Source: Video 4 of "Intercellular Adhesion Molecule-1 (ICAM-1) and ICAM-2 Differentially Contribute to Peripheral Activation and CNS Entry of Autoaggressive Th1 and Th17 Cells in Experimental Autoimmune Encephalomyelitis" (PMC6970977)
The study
The authors ask what the adhesion molecules ICAM-1 and ICAM-2 do in T-cell activation and in the interaction of mouse Th1 and Th17 cells with the blood-brain barrier.

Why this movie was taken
It is one of a pair comparing wild-type and ICAM-1/ICAM-2 double-knockout primary mouse brain microvascular endothelial cells in a flow chamber. By file number this is the knockout; no genotype is printed in the frames seen, so this is not certain. The text suggests IL-1β-stimulated endothelium, but the caption does not say. Myelin-specific Th1 (red) and Th17 (green) cells, mixed about 1:1 and carrying tdTomato or GFP, flow over the endothelial layer (grey, phase contrast). The arrow at top right gives flow direction. Low shear (0.1 dyn/cm2) for 5 min is followed by 1.5 dyn/cm2 for 25 min. Clock is minutes:seconds; 10x objective; scale bar 50 µm in the full view. Parts are shown as a digital zoom-in.

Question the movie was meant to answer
How do Th1 and Th17 cells behave on this endothelium under flow, and do the two types differ?

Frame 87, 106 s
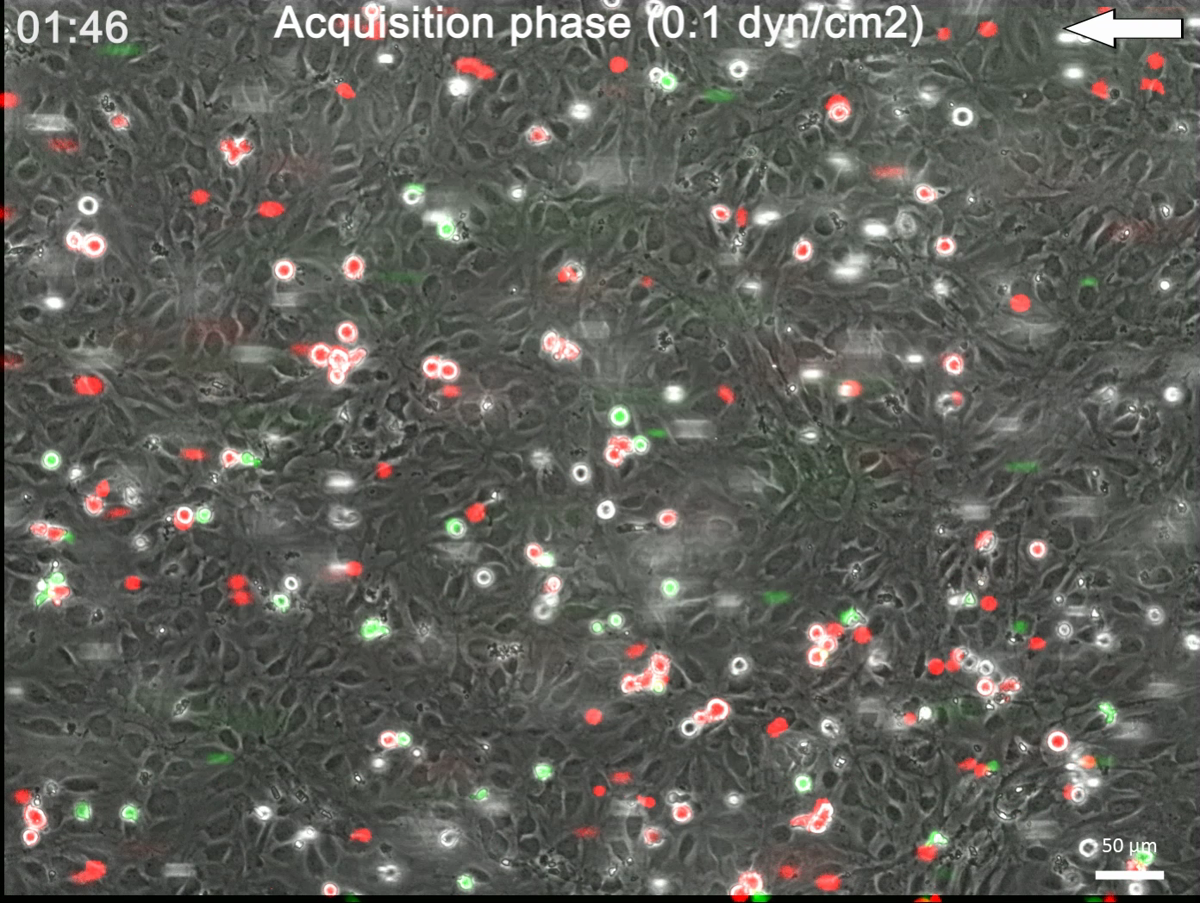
The brain endothelial monolayer, a model of the blood-brain barrier, is meeting Th1 and Th17 cells at low shear, where contacts last long enough for capture. The endothelial cells form a largely continuous sheet of closely packed, elongated cells. In other work, T cells arrest on this endothelium through LFA-1 binding ICAM-1 and α4β1 binding VCAM-1, then polarise and crawl over long distances, against the flow, using ICAM-1 and ICAM-2 (PMC8121105). The opening title states that this endothelium lacks ICAM-1 and ICAM-2, so LFA-1 is without those two ligands and VCAM-1 probably carries more of the adhesion. The later 1.5 dyn/cm2 step will test which bonds hold and whether the cells can crawl.

At 1:46 the population is mixed. Many T cells are round and phase-bright with matching fluorescence, so they are stationary or slow but not yet spread. Others are streaked along the flow axis, or their fluorescence lacks a phase outline, probably because they moved between channel exposures. Some sit in clusters, a few containing both subsets, so part of this accumulation may reflect T cell–T cell contact. Stationary Th1 cells or clumps outnumber Th17 about two to one, but this cannot separate better capture from unequal input or labelling. Stable arrest, crawling and diapedesis cannot be judged yet.

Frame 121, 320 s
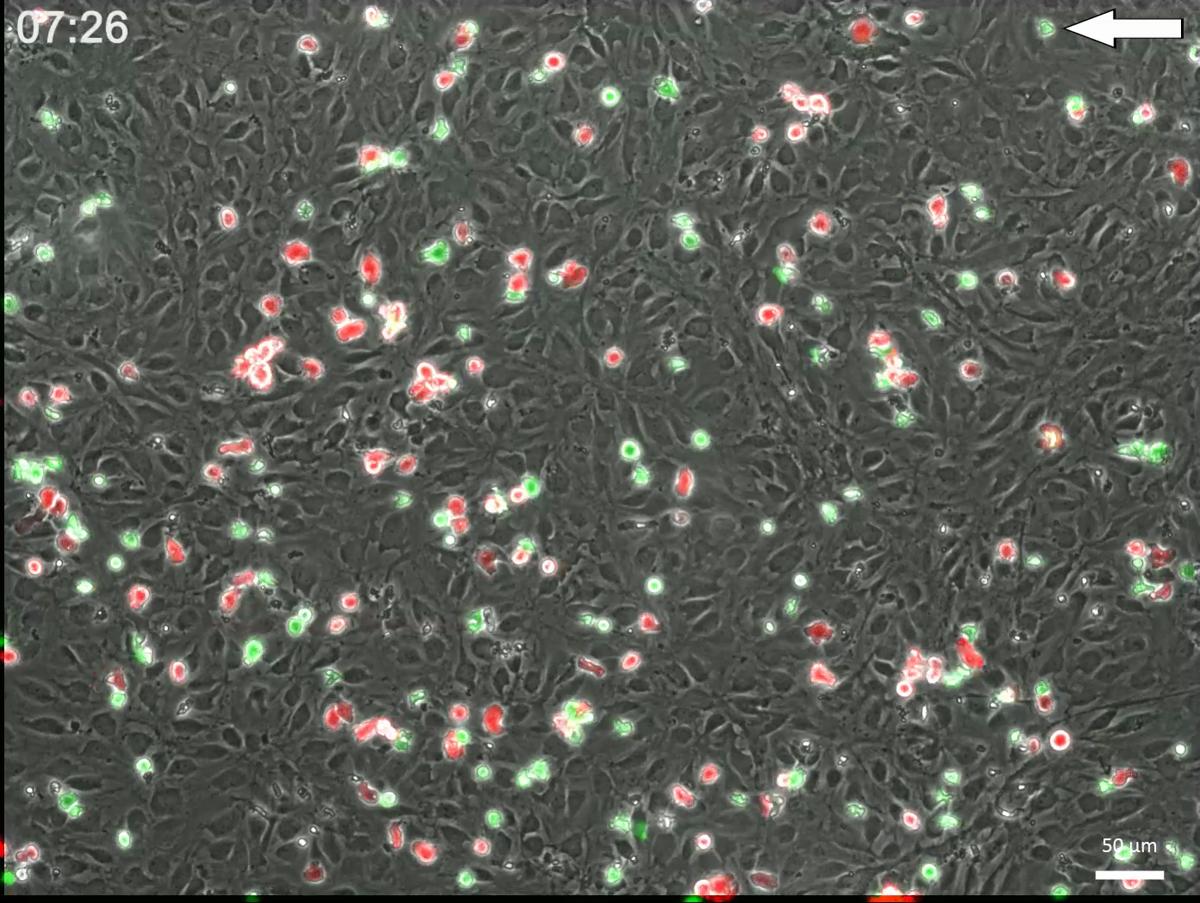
The T cells pass from capture to a shear-resistant hold. Stationary cells of both subsets keep accumulating until about 4:56, although the 1.5 dyn/cm2 label appears by 3:26, so the flow at the endothelium probably rises only near 5 min. At 5:06 cells streak past faster, and stationary Th1 cells or clumps fall from about 120 to 87 and Th17 from about 76 to 64 by 5:56. Several clusters shrink or break up, as expected if cells held mainly by neighbours or by few bonds are pulled off. A Th1 aggregate drifting through at 3:36 shows that some clumps formed in suspension. Passing cells become rare by 7:26, so most of those left are attached.

Many remaining Th1 and Th17 cells have become irregular, elongated or less phase-bright, indicating spreading and polarisation, while others stay round and nearly fixed. Beside one round Th1 cell a faint, flat tdTomato patch is visible by 7:26, which might be the first sign of crossing. Without ICAM-1 and ICAM-2, α4β1–VCAM-1 is a plausible anchor, though the movie does not identify the bond.

The Th1 excess has narrowed to about four to three, because proportionally more Th1 cells were lost at the shear step. The endothelial sheet remains largely continuous.

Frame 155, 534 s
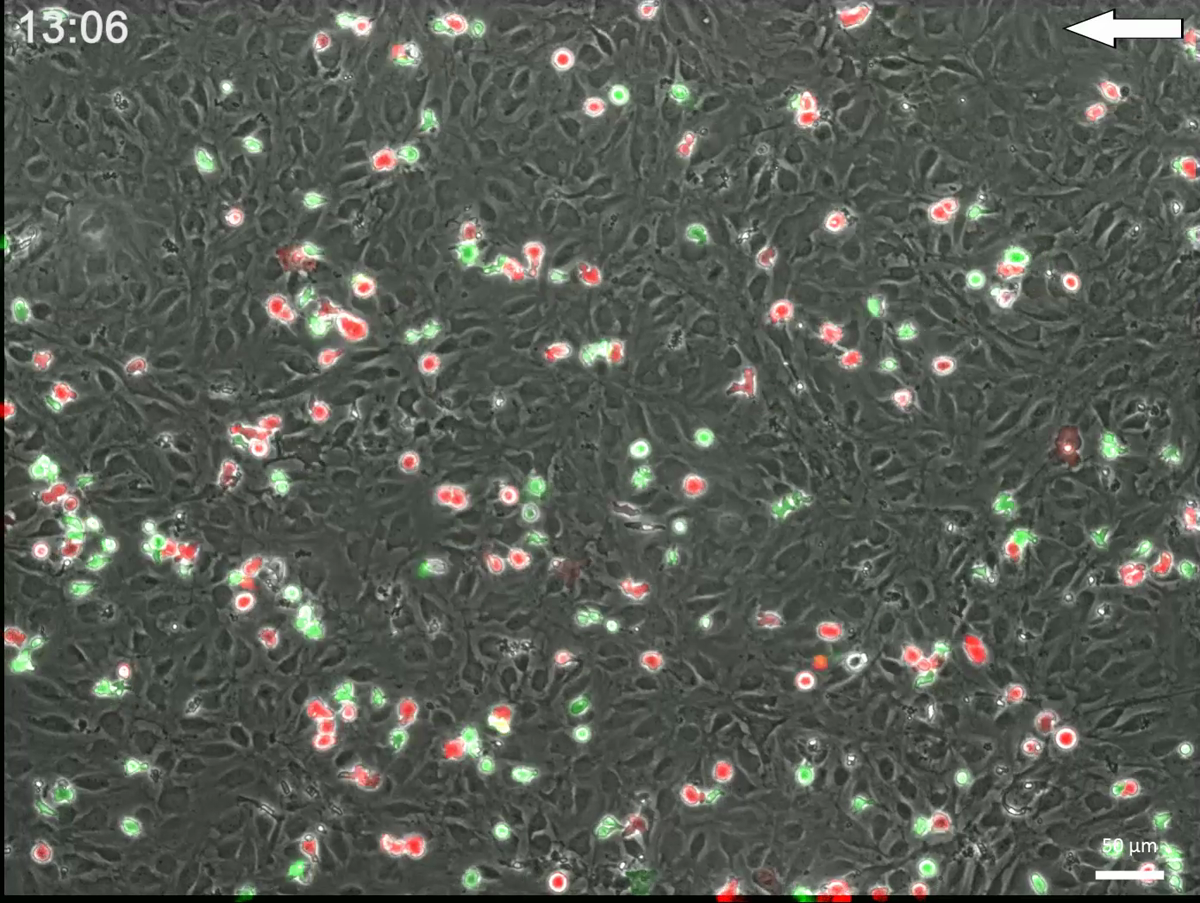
The attached T cells keep rearranging and slowly peeling away under 1.5 dyn/cm2, while a few Th1 cells slowly cross the endothelium. One mixed cluster stretches and divides between 9:16 and 10:16 but stays attached. Part of another mixed chain is lost between 12:26 and 12:36, leaving two Th1 cells, and a compact Th1-rich cluster that held for minutes breaks up at 12:46 and is gone by 12:56. Adhesion to neighbours therefore does not secure a group for long. Adherent numbers fall modestly.

Other cells of both subsets shift and change neighbours, probably by crawling or being dragged, while some round Th1 and Th17 cells barely move. In earlier flow studies, T cells crawled on this endothelium in an ICAM-1- and ICAM-2-dependent way (PMC8121105), so this limited travel fits their absence here.

The Th1 cell with the faint flat patch shows the slowest passage. The patch enlarges steadily from about 10:36 while the bright body shrinks, until only a dot remains at 13:06, as expected if the body empties through a narrow opening and spreads below. A second Th1 cell on the upstream side is part flat by 12:06 and almost wholly flat by 13:06. Diapedesis is likely, although cell damage could look similar. No clear Th1–Th17 difference emerges.

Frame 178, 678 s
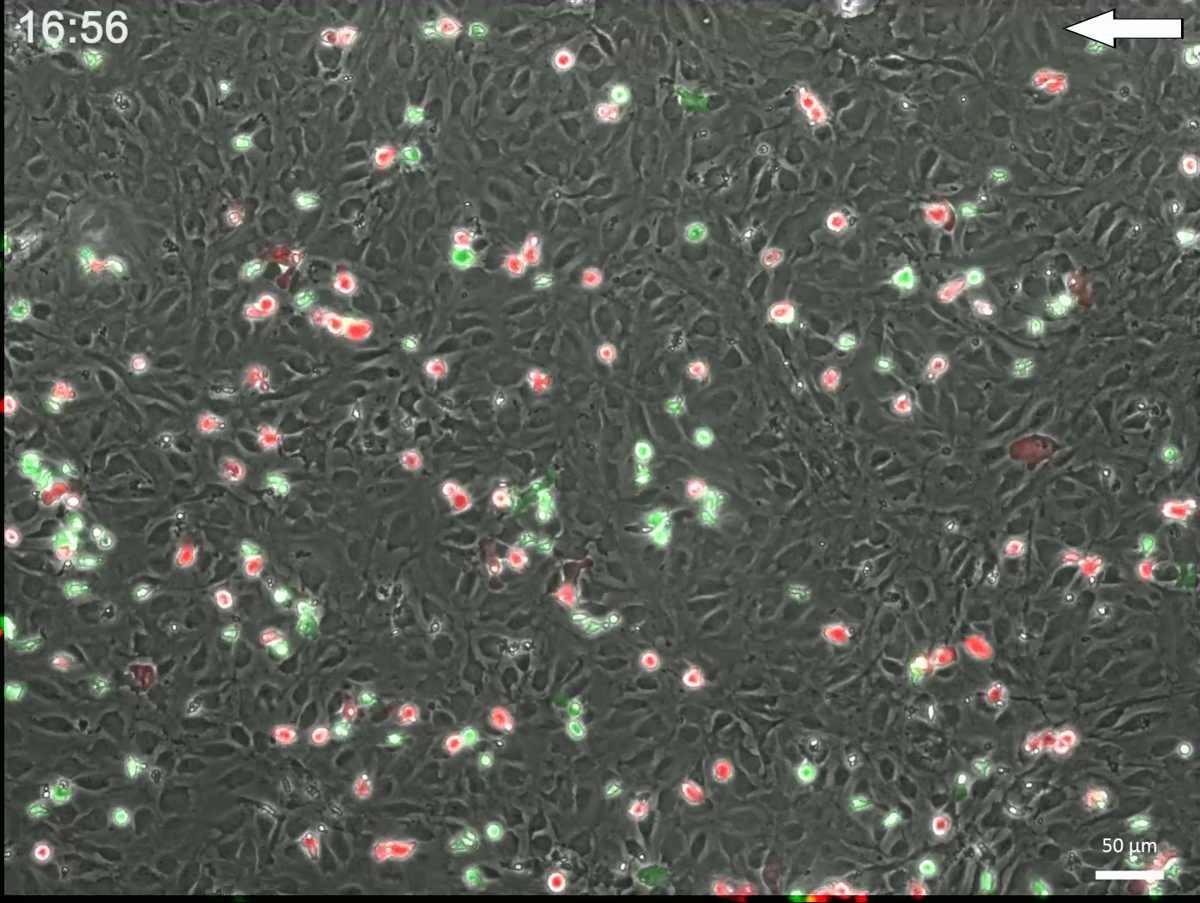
T cells of both subsets now appear to be crossing the endothelium. Near the downstream edge, a Th1 cell that is round and phase-bright at 13:46 shows a dim, flat part beside its bright body at 14:26, and is a broad, phase-dark shape by 15:06. It persists to 16:56, as expected of diapedesis, with the body squeezing through over about a minute and spreading beneath the monolayer. Two Th1 cells on the upstream side lose their bright bodies similarly, the slow-crossing Th1 cell loses its last bright dot by about 14:00, and a Th17 cell flattens by 14:26, so crossing is not confined to Th1. In the wild-type companion movie the authors label this same dim, phase-dark form as diapedesis. Retained fluorescence and intact outlines also make lysis less likely.

Most T cells remain on the surface. Clusters keep shedding or rearranging, while a Th17 group shifts downstream, by crawling or being dragged. Downstream motion would suit weak LFA-1 support with VCAM-1 holding. On this double-knockout endothelium, ICAM-1 and ICAM-2 are evidently not absolutely required for crossing, though only a few cells have crossed.

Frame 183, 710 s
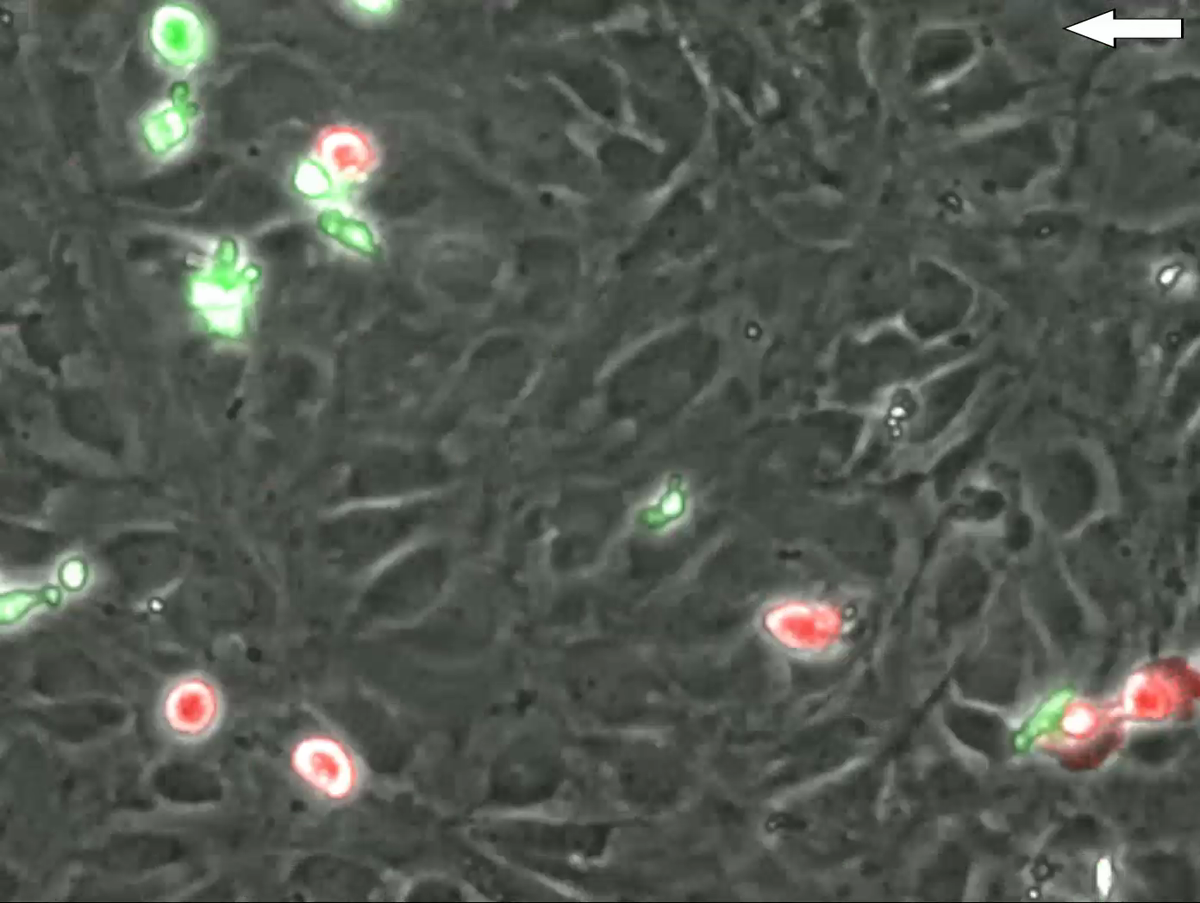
The attached T cells hold their places under shear while changing shape, and the closer view, with fewer cells in the field only because of the zoom, shows how differently individual cells engage the endothelium. Two Th1 cells remain compact with a full bright phase halo, so most of each body still sits above the monolayer. Several Th17 cells are irregular, with small lobes or darker projections, probably probing or anchoring protrusions. Their positions relative to neighbouring T cells barely change, so this reshaping is not productive crawling.

In a mixed group on the upstream side, Th1 material now forms broad, dim patches beside bright, rounded bodies, with an elongated Th17 cell alongside. This matches the earlier two-part appearance, so one or more Th1 cells are probably part-way through diapedesis, although overlap within the group hides individual outlines. The surrounding endothelium shows no large gap, suggesting local passage rather than monolayer breakdown. At the recording's steady 10 s per frame this stretch lasts under a minute, so the shape changes are quick compared with any crossing seen so far.

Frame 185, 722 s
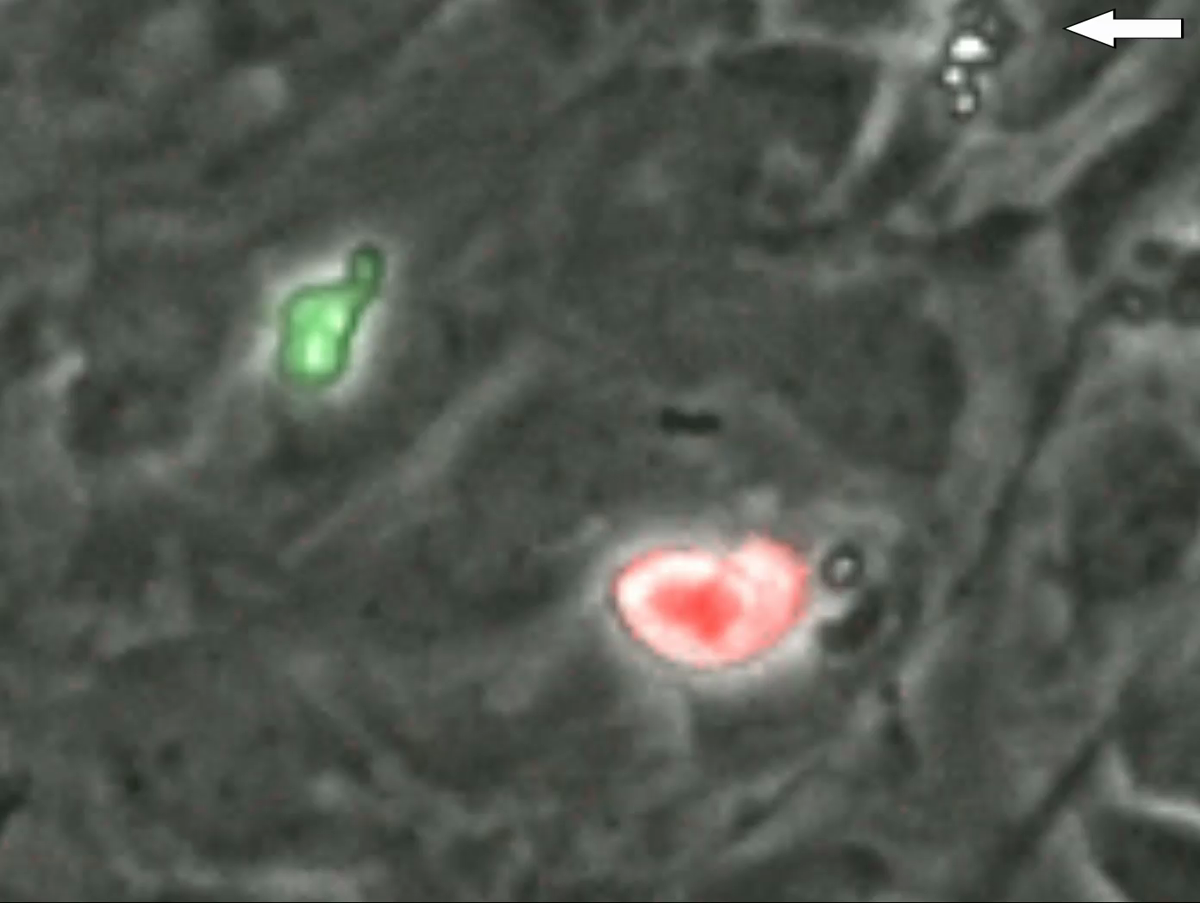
The Th17 cell is actively remodelling and edging across the endothelium, while the neighbouring Th1 cell stays anchored almost in place. At first the Th17 cell has a dark lobe pointing obliquely downstream. Its body then shifts that way by less than a cell length, ending broader with a narrow projection trailing upstream. This probably reflects actin-driven protrusion at the front and a uropod-like tail still being pulled in, though shear drag could bias the direction. It softens my earlier view that this reshaping was not productive: this cell makes a short crawl.

The Th1 cell goes from tapered to rounder and two-lobed without clear net movement. Its phase halo persists, so it remains mainly on the surface. The Th17 cell's core is less phase-bright, suggesting a flatter body, but neither cell shows the sunken shape expected of completed diapedesis. Apparent enlargement is only zoom. Two cells cannot establish a Th1–Th17 difference.

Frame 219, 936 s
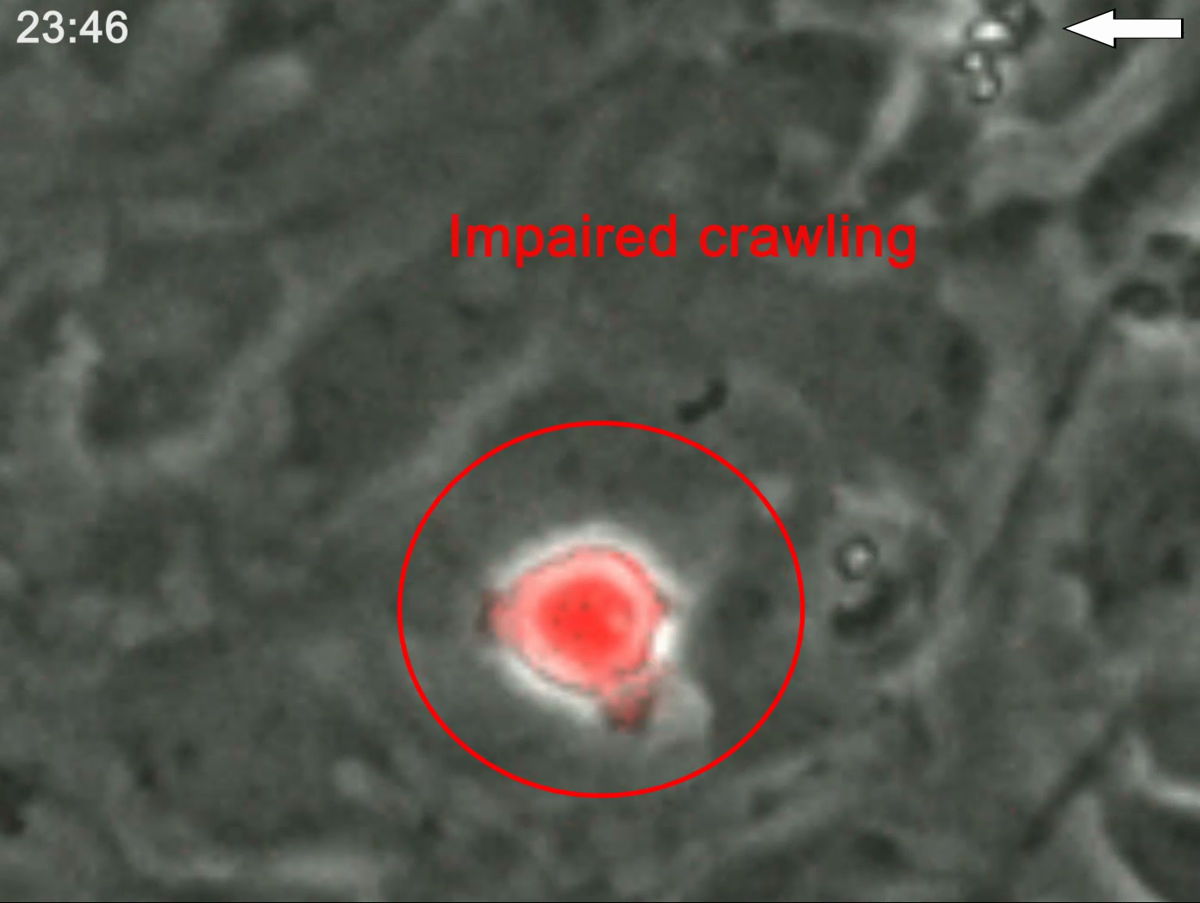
The Th1 cell is stuck in unproductive probing: it is anchored and its cytoskeleton is active, but it cannot turn protrusion into travel. It slips downstream by about 7 µm, less than a body length, in roughly the first two minutes, then stays nearly put. Thin, dark, flattened projections appear in turn across the flow, upstream and downstream by 23:46, without one stable front. Its bright halo persists, so it has not crossed. The authors label this "Impaired crawling". Without endothelial ICAM-1 and ICAM-2, LFA-1 probably cannot supply the traction that stabilises a leading edge, while VCAM-1 may hold the cell.

The Th17 cell sends out several projections at 19:06–19:56, retracts them, and is round and phase-bright by about 21:36. By 22:16 it is gone, leaving no flattened fluorescent body, so it probably lost adhesion and was swept away rather than crossing. Its earlier shift, which I called a short crawl, therefore did not lead to sustained crawling and may have been partly drag.

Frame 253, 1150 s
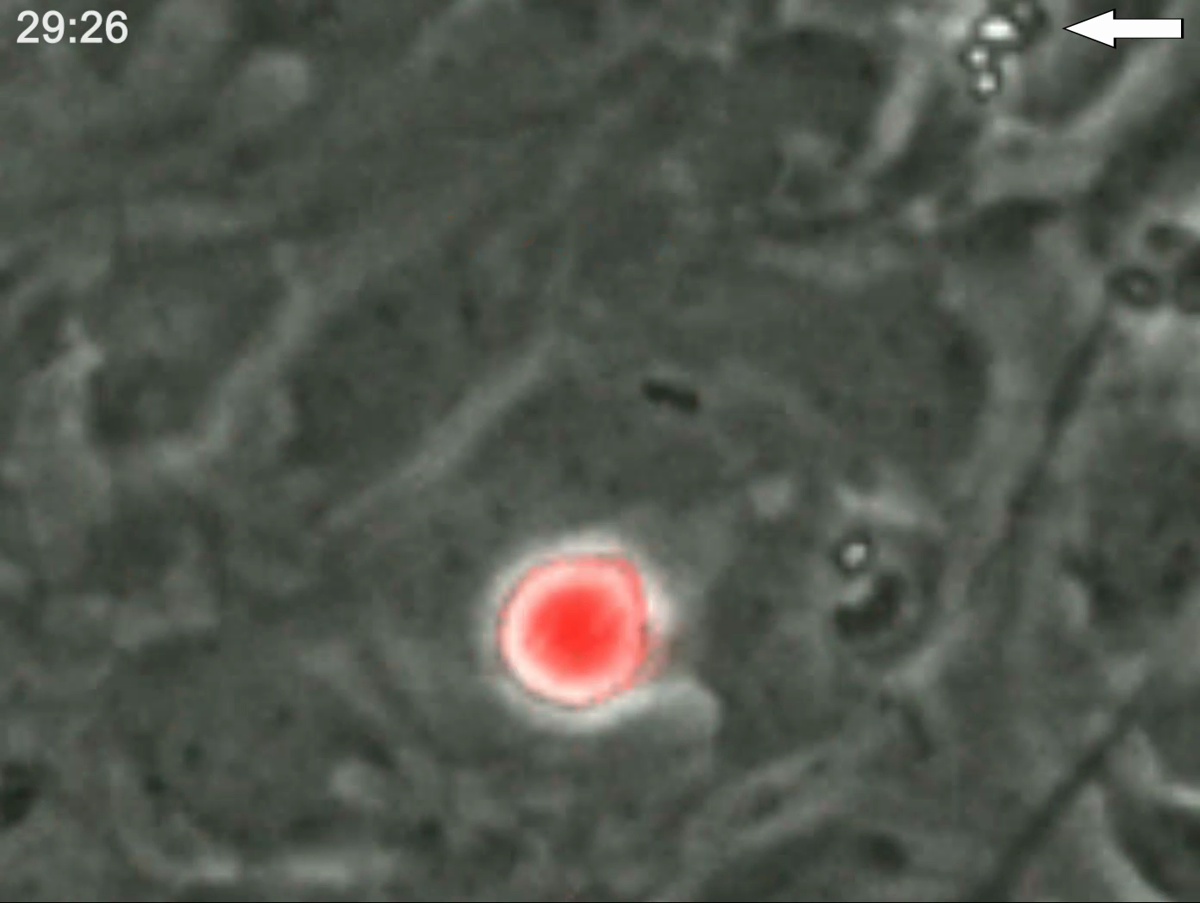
The Th1 cell loses its polarity yet keeps its grip: it makes two more attempts to spread, in opposite directions, then rounds up without leaving its spot. At 24:46 a dim, flattened lobe extends downstream. By 25:36 that side has rounded off and the flattened extension points obliquely upstream, so polarity has reversed within a minute. By 26:36 the cell is compact with a full bright halo, and it stays so through 28:26. At 29:26 only a small, dim bulge appears on the upstream side, perhaps renewed probing.

Holding for about three minutes while rounded at 1.5 dyn/cm2 shows that a small contact area can resist the flow, unlike the Th17 cell, which was lost soon after rounding. VCAM-1 remains a plausible anchor. Without ICAM-1 and ICAM-2, new protrusions probably gain too little LFA-1 traction to persist and retract under cortical tension, though fading chemokine signalling could also contribute. Near the end of the recording, this cell has neither crawled far nor crossed.

